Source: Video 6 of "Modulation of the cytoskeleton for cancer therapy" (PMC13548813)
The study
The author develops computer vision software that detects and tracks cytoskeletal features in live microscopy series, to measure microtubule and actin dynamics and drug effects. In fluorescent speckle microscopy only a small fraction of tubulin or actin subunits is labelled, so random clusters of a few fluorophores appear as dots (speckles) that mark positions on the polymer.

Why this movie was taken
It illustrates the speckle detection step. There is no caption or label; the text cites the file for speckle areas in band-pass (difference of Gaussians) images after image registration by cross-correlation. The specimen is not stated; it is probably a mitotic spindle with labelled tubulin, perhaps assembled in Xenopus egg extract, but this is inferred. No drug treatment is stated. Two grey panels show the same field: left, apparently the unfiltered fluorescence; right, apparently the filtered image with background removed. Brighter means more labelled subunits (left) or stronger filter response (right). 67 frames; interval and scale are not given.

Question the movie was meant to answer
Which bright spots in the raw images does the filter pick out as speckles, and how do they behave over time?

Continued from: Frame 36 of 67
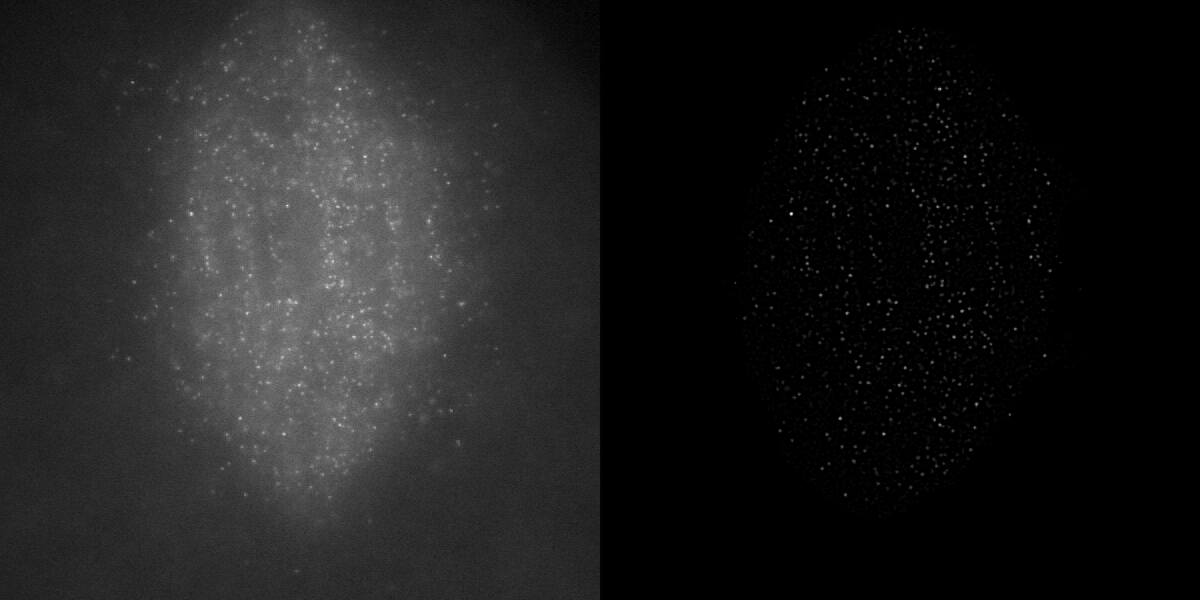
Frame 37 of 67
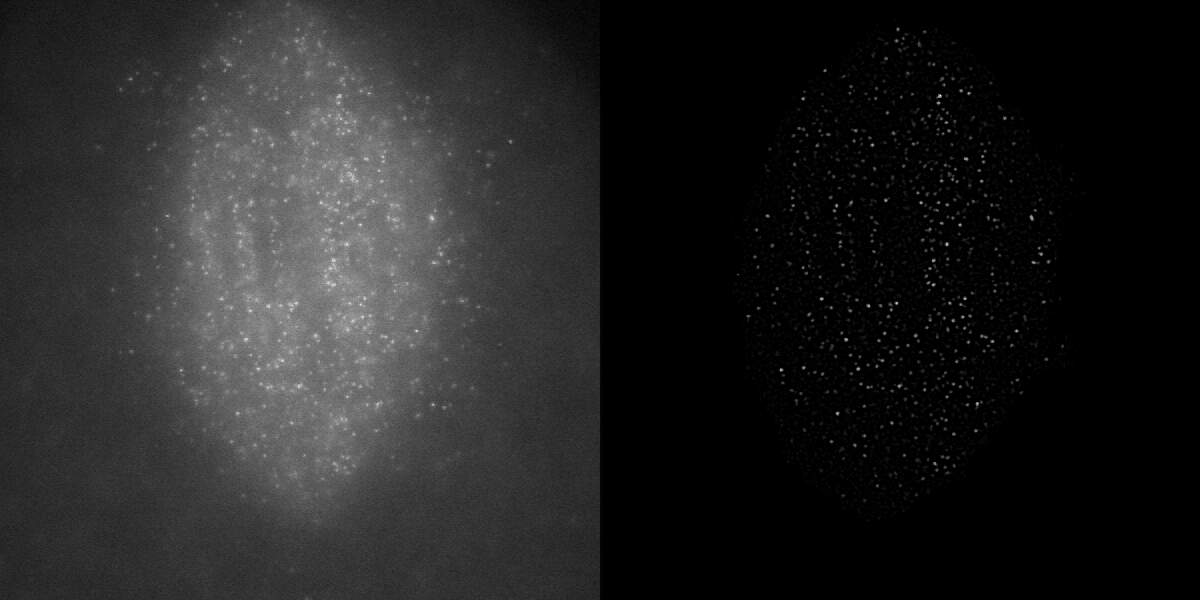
The spindle takes another small poleward step. All speckles followed across this interval in the upper half move toward the upper pole and almost all in the lower half toward the lower pole, by about 0.7% of spindle length. The step is little wider than a speckle, which is why the dense column and other bundles appear to hold their place.

The small group just below the central darker space again moves less than its neighbours and keeps much of its arrangement, so slower, perhaps kinetochore-attached, microtubules remain possible there. In the middle zone followed speckles split between the two directions, as expected of overlapping antiparallel microtubules.

On the other side of the space a bundle beside a dark lane gains a distinct speckled row, and a broad group below the dense column becomes more compact. Sliding, turnover or refocusing could each do this within one frame.

The glow recovers by about the same proportion inside and outside the spindle, and the spindle does not enlarge. The dip at frame 36 was therefore a whole-field brightness change.

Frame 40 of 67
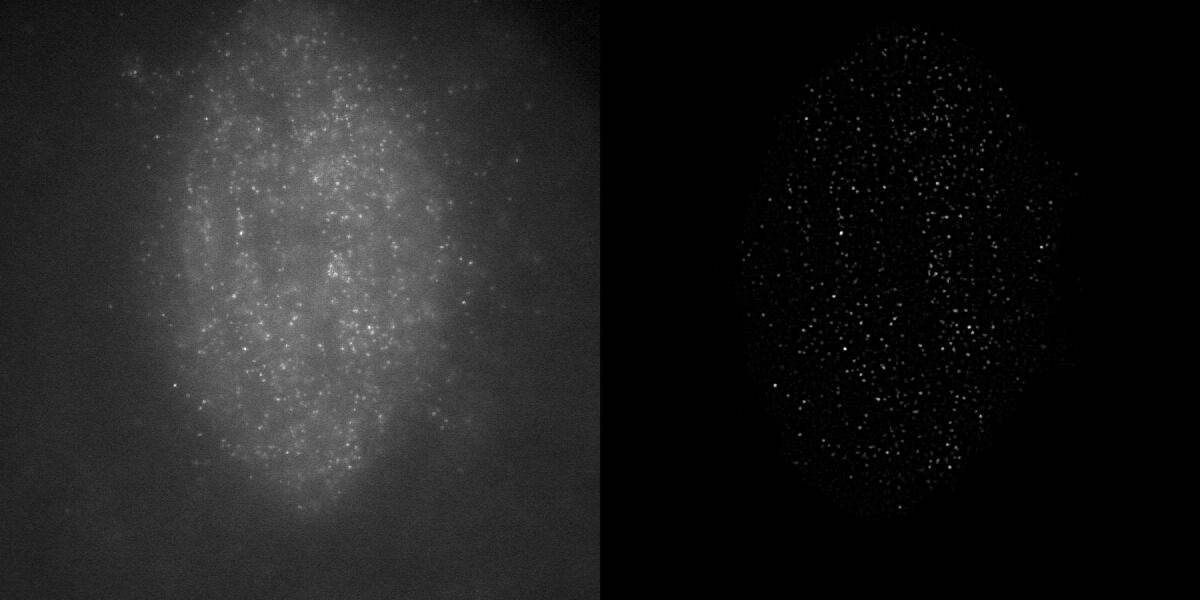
Flux keeps renewing the spindle, and its uneven loss of marks follows from it. On one bundle in the upper half a speckle moves about 4% of spindle length toward the upper pole between frames 37 and 40, and all others followed through this stretch in that half go the same way; in the lower half nearly all move toward the lower pole. Around the middle the two directions are about equally common.

The dense column beside the central darker space thins just above its lower end, where a compact cluster edges slightly toward the upper pole instead of staying fixed. Across the space, the row that became distinct at frame 37 gathers into a short upper group with sparser marks below. Just below the space a few marks still hardly move, which keeps a slower population, perhaps kinetochore microtubules, plausible.

The bright flank mark of frame 37 is no longer identifiable by frame 38. The upper flank group persists as a hazy cluster that shifts slowly toward the upper pole. Glow and filter response drop at frame 40 without spindle shrinkage, and the surroundings dim as well.

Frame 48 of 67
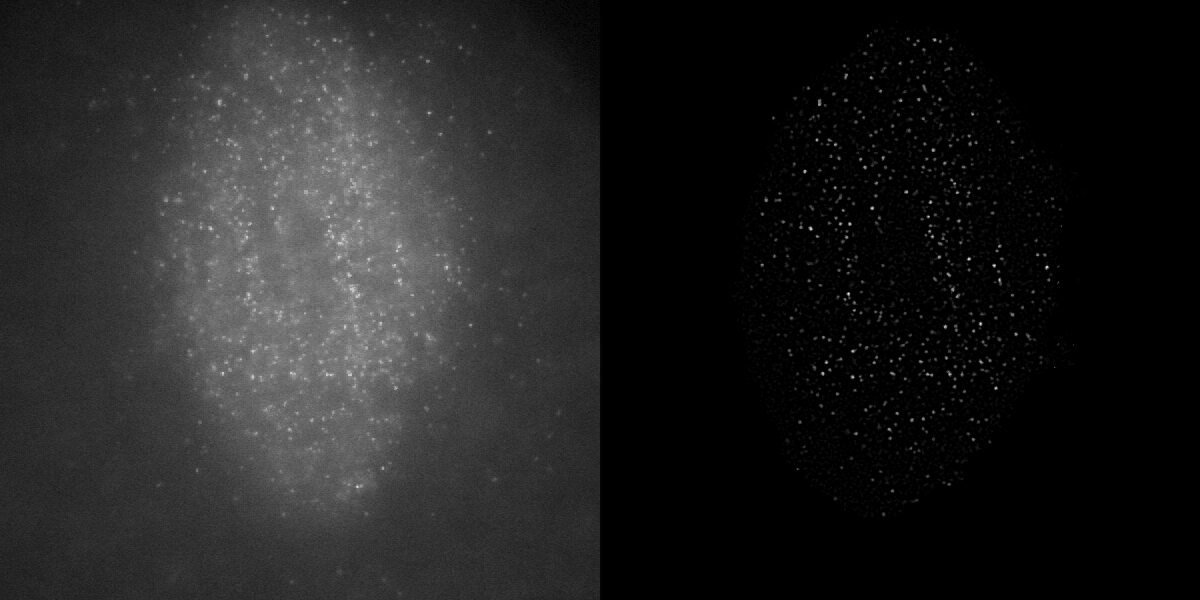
The exchange of marks beside the central darker space is now explained mainly by transport. Over frames 40 to 48 followed speckles in the lower half move 6–7% of spindle length toward the lower pole, and speckles in the upper half cover a similar distance toward the upper pole. On the left bundle a mark slides steadily toward the lower pole, so speckles come to lie lower on that side. The compact cluster at the lower end of the dense column is gone by frame 43; other groups line that bundle from frame 44 and form an almost continuous string by frame 48, supplied by opposed streams and new incorporation.

Near the lower pole, a bright mark can be followed to frame 48 as it steps toward the tip, so flux carries polymer into the polar region, where in other spindles minus ends are disassembled.

The movement follows the axis of the spindle as it tilts: lower-half speckles now also shift toward the right flank and upper-half ones toward the left.

The transverse edge across the lower spindle at frames 47 and 48 is probably compression, not a boundary in microtubule density. The upper flank group has loosened.

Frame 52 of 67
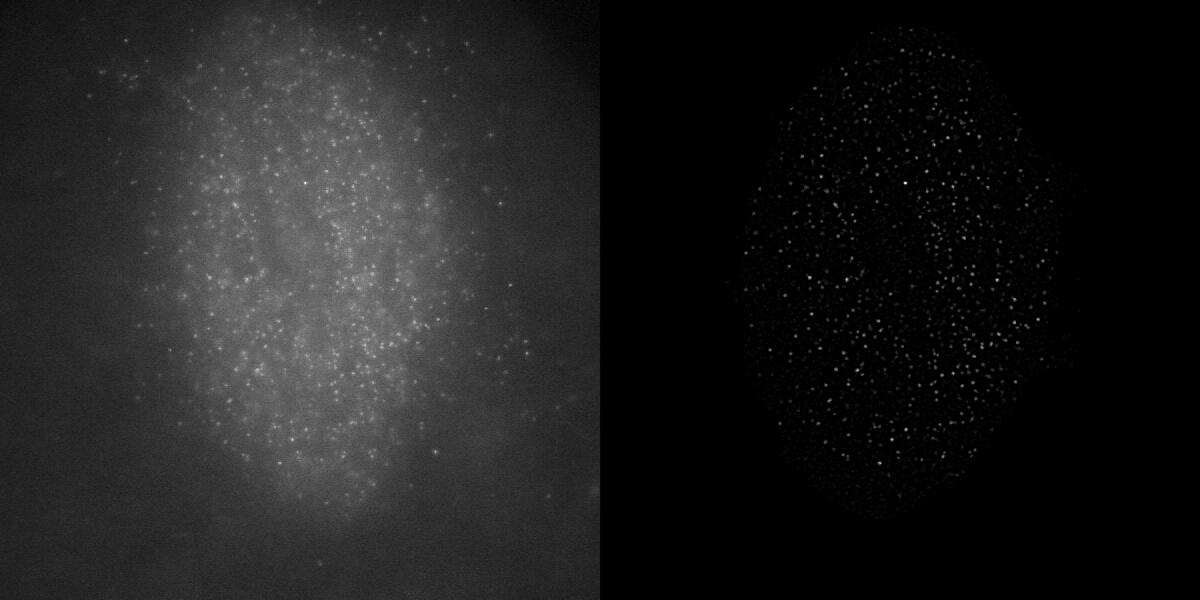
The bundle beside the central darker space keeps a dense speckled patch at almost the same level from frame 48 to 52, but it is a crossing zone and not a stationary one: speckles there move both ways, and outside the middle every one followed through these frames moves toward its own pole. Upper-half speckles advance up to about 4% of spindle length in four frames, and lower-half ones keep a similar pace. A patch can stay level while its microtubules slide through it, provided that opposed streams and new polymer refill it. The rest of the long string of frame 48 breaks up within a frame or two.

The small group near the lower pole is no longer followable, as expected when polymer reaches the pole and turns over, though focus could also hide it. The transverse edge disappears by frame 49, so it was not a microtubule boundary.

Flank groups become distinct again by frame 52, so their earlier loosening need not mean detachment. The body and its surroundings dim together at frame 52. A single sharp point above the central space, present only at frame 52, may be noise.

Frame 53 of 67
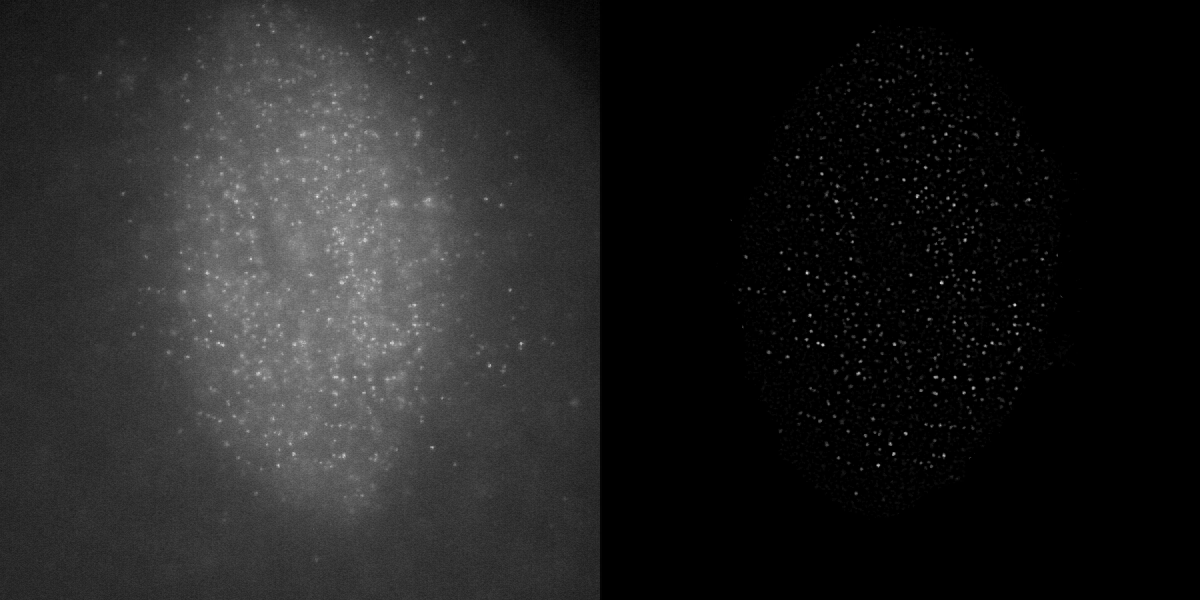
The spindle advances by one more step of poleward flux: most followed speckles in the upper half move toward the upper pole and most in the lower half toward the lower pole, by about 0.7% of spindle length. In the middle zone they divide almost evenly, so the dense patch beside the central darker space and the cluster just below it look level while their individual marks exchange. Just above, the same side of the spindle gains a more distinct group of speckles, through incorporation or refocusing.

On the right flank a lower-half speckle moves toward the lower pole, as its counterparts in the interior do. A turning spindle would carry that flank upward, so its tilt does not account for this motion.

Two hazy clusters near the right flank brighten where faint ones already lay, so they are more likely aggregates or peripheral polymer nearing focus than new growth. The upper flank group blurs again; the lower one remains nearby. The sharp point above the central space is gone, supporting noise. The whole field brightens again. A short transverse row in the lower spindle is probably coincidental or a compression effect.

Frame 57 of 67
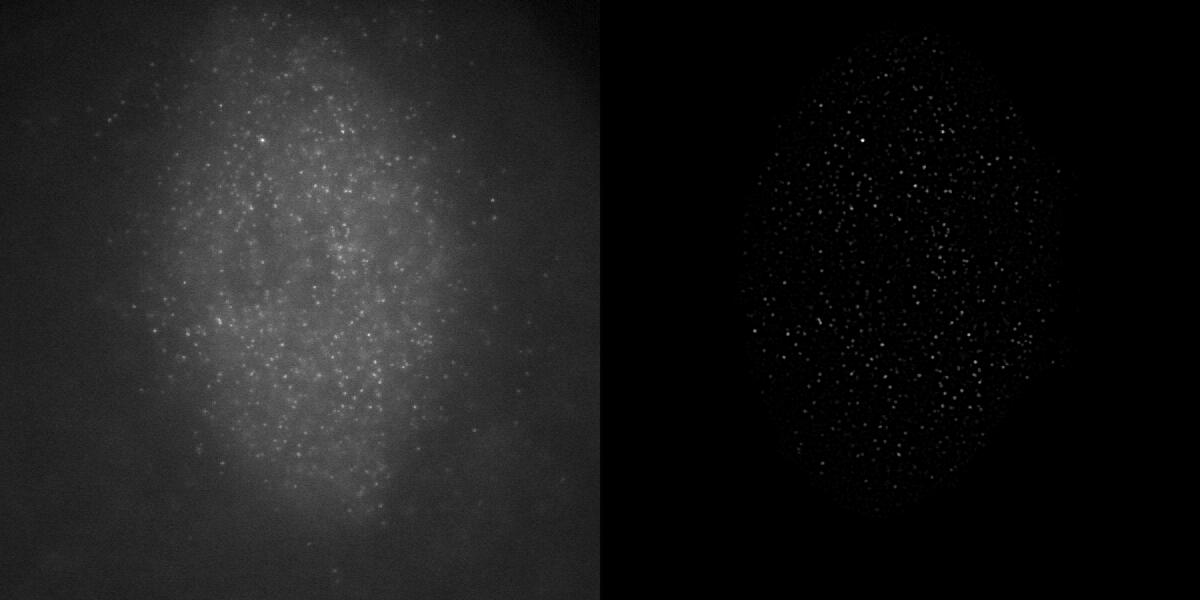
Opposed poleward streams run through both flanks and the interior of the spindle. Nearer the left flank, a cluster in the lower half settles toward the lower pole from frame 54 to 57 at nearly the common flux speed. On the right flank a lower-half speckle also travels toward the lower pole, by about 4% of spindle length over these frames, while upper-half speckles move toward the upper pole. Because the lower half moves down on both flanks, slow turning of the spindle cannot be the cause. Sliding of antiparallel microtubules, probably by kinesin-5, fits.

The dense patch beside the central darker space keeps nearly the same level because speckles pass through it in both directions. The cluster just below becomes compact at frame 55 and is gone by frame 57. The hazy right-flank clusters of the upper half edge toward the upper pole as they fade, and may be aggregates carried with the polymer.

At frame 57 the body dims by about a fifth and the surroundings by at least as much, so this is a whole-field change. One very bright point in the upper half appears only then, probably an aggregate or noise.

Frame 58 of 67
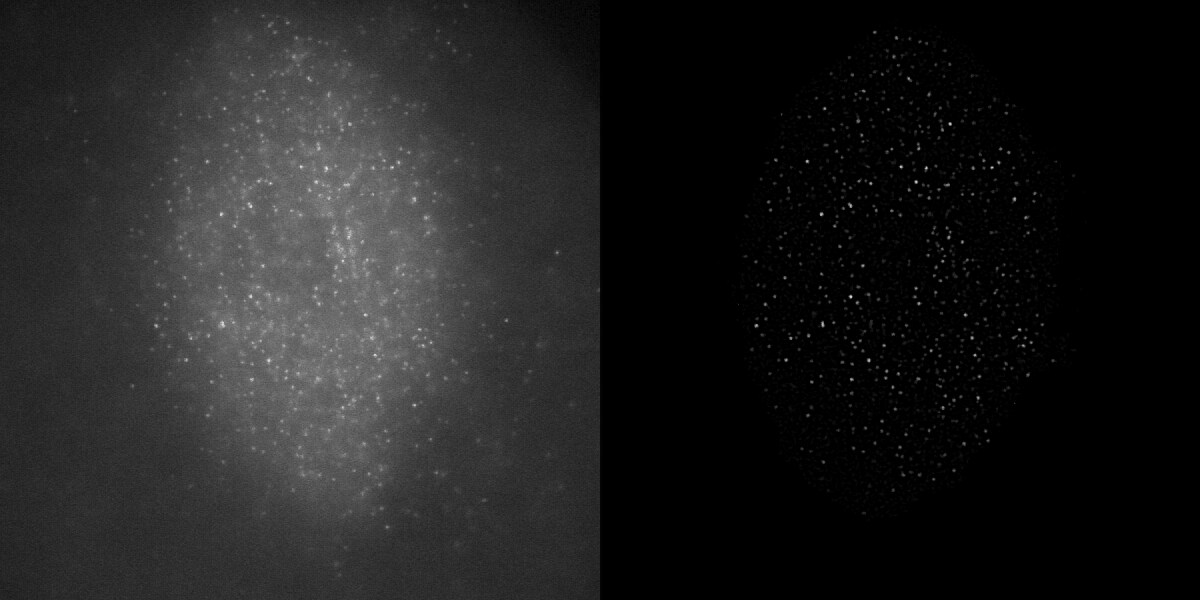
Over this one interval the spindle takes another poleward step, with most followed speckles moving toward the upper pole in the upper half and toward the lower pole in the lower half. The whole array also shifts slightly upward, so the upper-half step looks larger than the lower-half one.

The dense patch beside the central darker space keeps its level while its marks rearrange. At its top, two short parallel columns of speckles reappear, now brighter; just below, separate marks give way to oblique, partly merged streaks. In the middle zone followed speckles move in both directions about equally, so closely packed antiparallel microtubules sliding past one another would look like this. The darker space and neighbouring lanes are also better defined, so focus may contribute.

The cluster in the lower half nearer the left flank survives another interval, more compact and slightly closer to the lower pole, in step with the flux around it.

The very bright point in the upper half is gone, so it was noise or a particle passing through focus. The glow recovers inside and outside the spindle together.

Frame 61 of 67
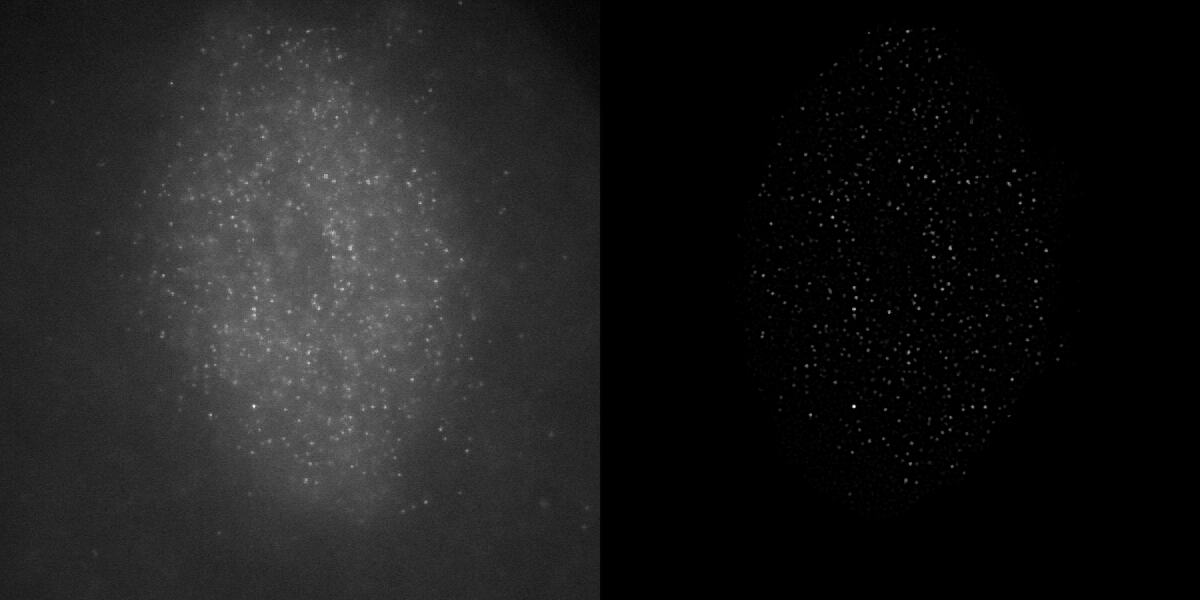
The two columns beside the central darker space now show the opposed streams side by side: a speckle on the left one edges toward the upper pole, while the brightest mark on the right one slides toward the lower pole by about 2% of spindle length from frame 58 to 61. Neighbouring bundle segments moving in opposite directions at one level fit antiparallel microtubules sliding apart, and neither drift of the field nor tilt can produce them.

The rest of the spindle agrees. Most followed upper-half speckles move toward the upper pole by about 0.9% of spindle length per frame, including a bright mark nearer the right flank, and most lower-half ones move toward the lower pole at a slightly slower apparent pace. The compact cluster in the lower half nearer the left flank keeps stepping toward the lower pole in frames 59 and 60 and is no longer recognizable at frame 61. A few marks in that half move the other way, as a minority of antiparallel microtubules would.

The glow falls by frame 61 inside and outside the spindle. Single very bright points at frames 60 and 61 lie in different places and are probably noise or passing particles.

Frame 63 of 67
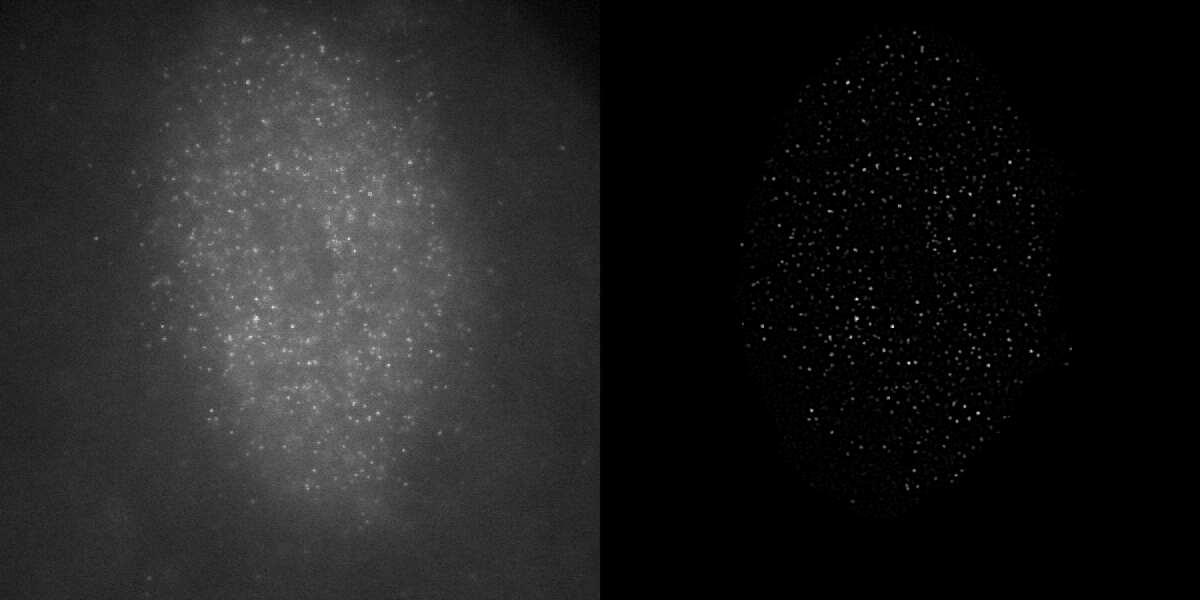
The spindle stays in steady state with poleward flux still running. The speckle pattern moves toward the upper pole in the upper half and toward the lower pole in the lower half, by about 0.7–1.1% of spindle length per frame. In the upper half near the right flank, one bright mark moves toward the upper pole and slightly inward, as polymer carried along converging microtubules would. Near the lower pole another closes on the tip, and below the darker space speckles slide toward the lower pole. Fewer speckles can be followed than earlier, and some go against the main stream in each half, so antiparallel microtubules or mismatched marks are mixed in. A group on the lower left flank stays nearly level.

Beside the central darker space, the marked patch keeps its level but its columns regroup into a tighter clump, through local sliding or turnover. The lanes soften by frame 63, so focus contributes. The very bright lower point of frame 61 has a dimmer counterpart at nearly the same place in frame 62, which makes noise a less likely explanation for that one.

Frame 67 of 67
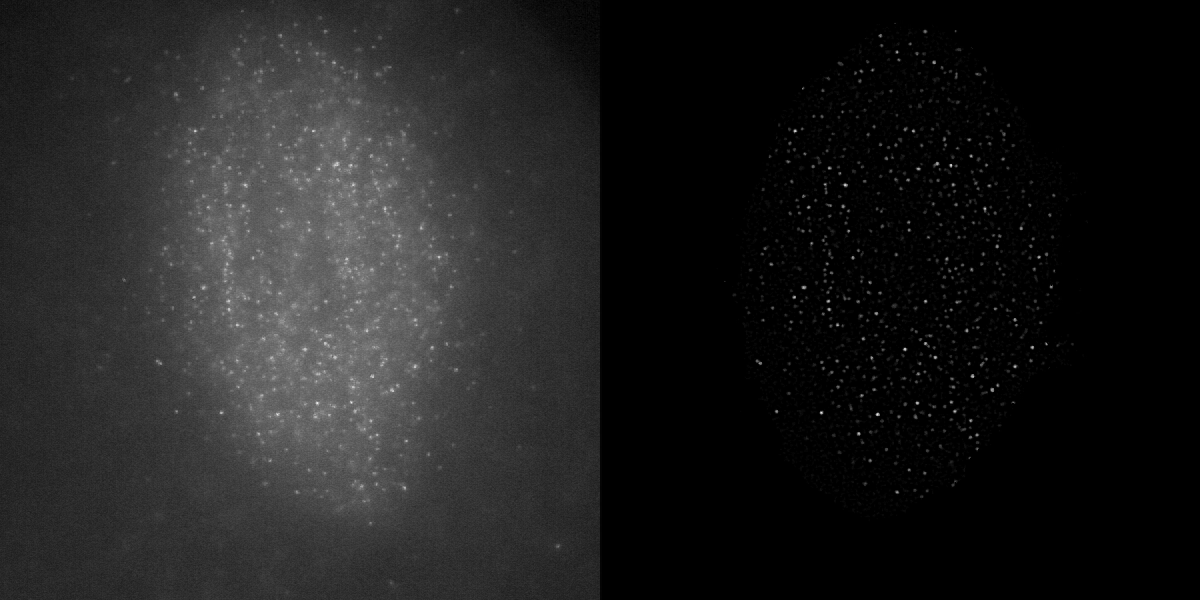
The spindle ends the movie bipolar and still in poleward flux. Between frames 63 and 64 the speckle pattern jumps outward by two to three times the usual step in both halves and matches much less well, so more time probably passed there; the polymer need not have accelerated. The following steps remain outward in both halves.

A hazy cluster near the midline of the lower half shifts toward the lower pole from frame 63 to 66, with a looser counterpart farther along at frame 67, in line with the flow around it. A few lower-half speckles instead move toward the upper pole, fitting mixed polarity. A speckled segment on the left bundle stays nearly level from frame 64, perhaps where opposed streams meet or where polymer slides more slowly.

By frame 67 the left bundle carries a straight string of speckles, which the filter also picks out, through new incorporation or refocusing. Across the darker space, the marked patch loosens and spreads slightly lower, and the compact left-bundle cluster of frame 63 is lost. The axis tilts a few degrees further over these frames, with the lower pole toward the right flank.

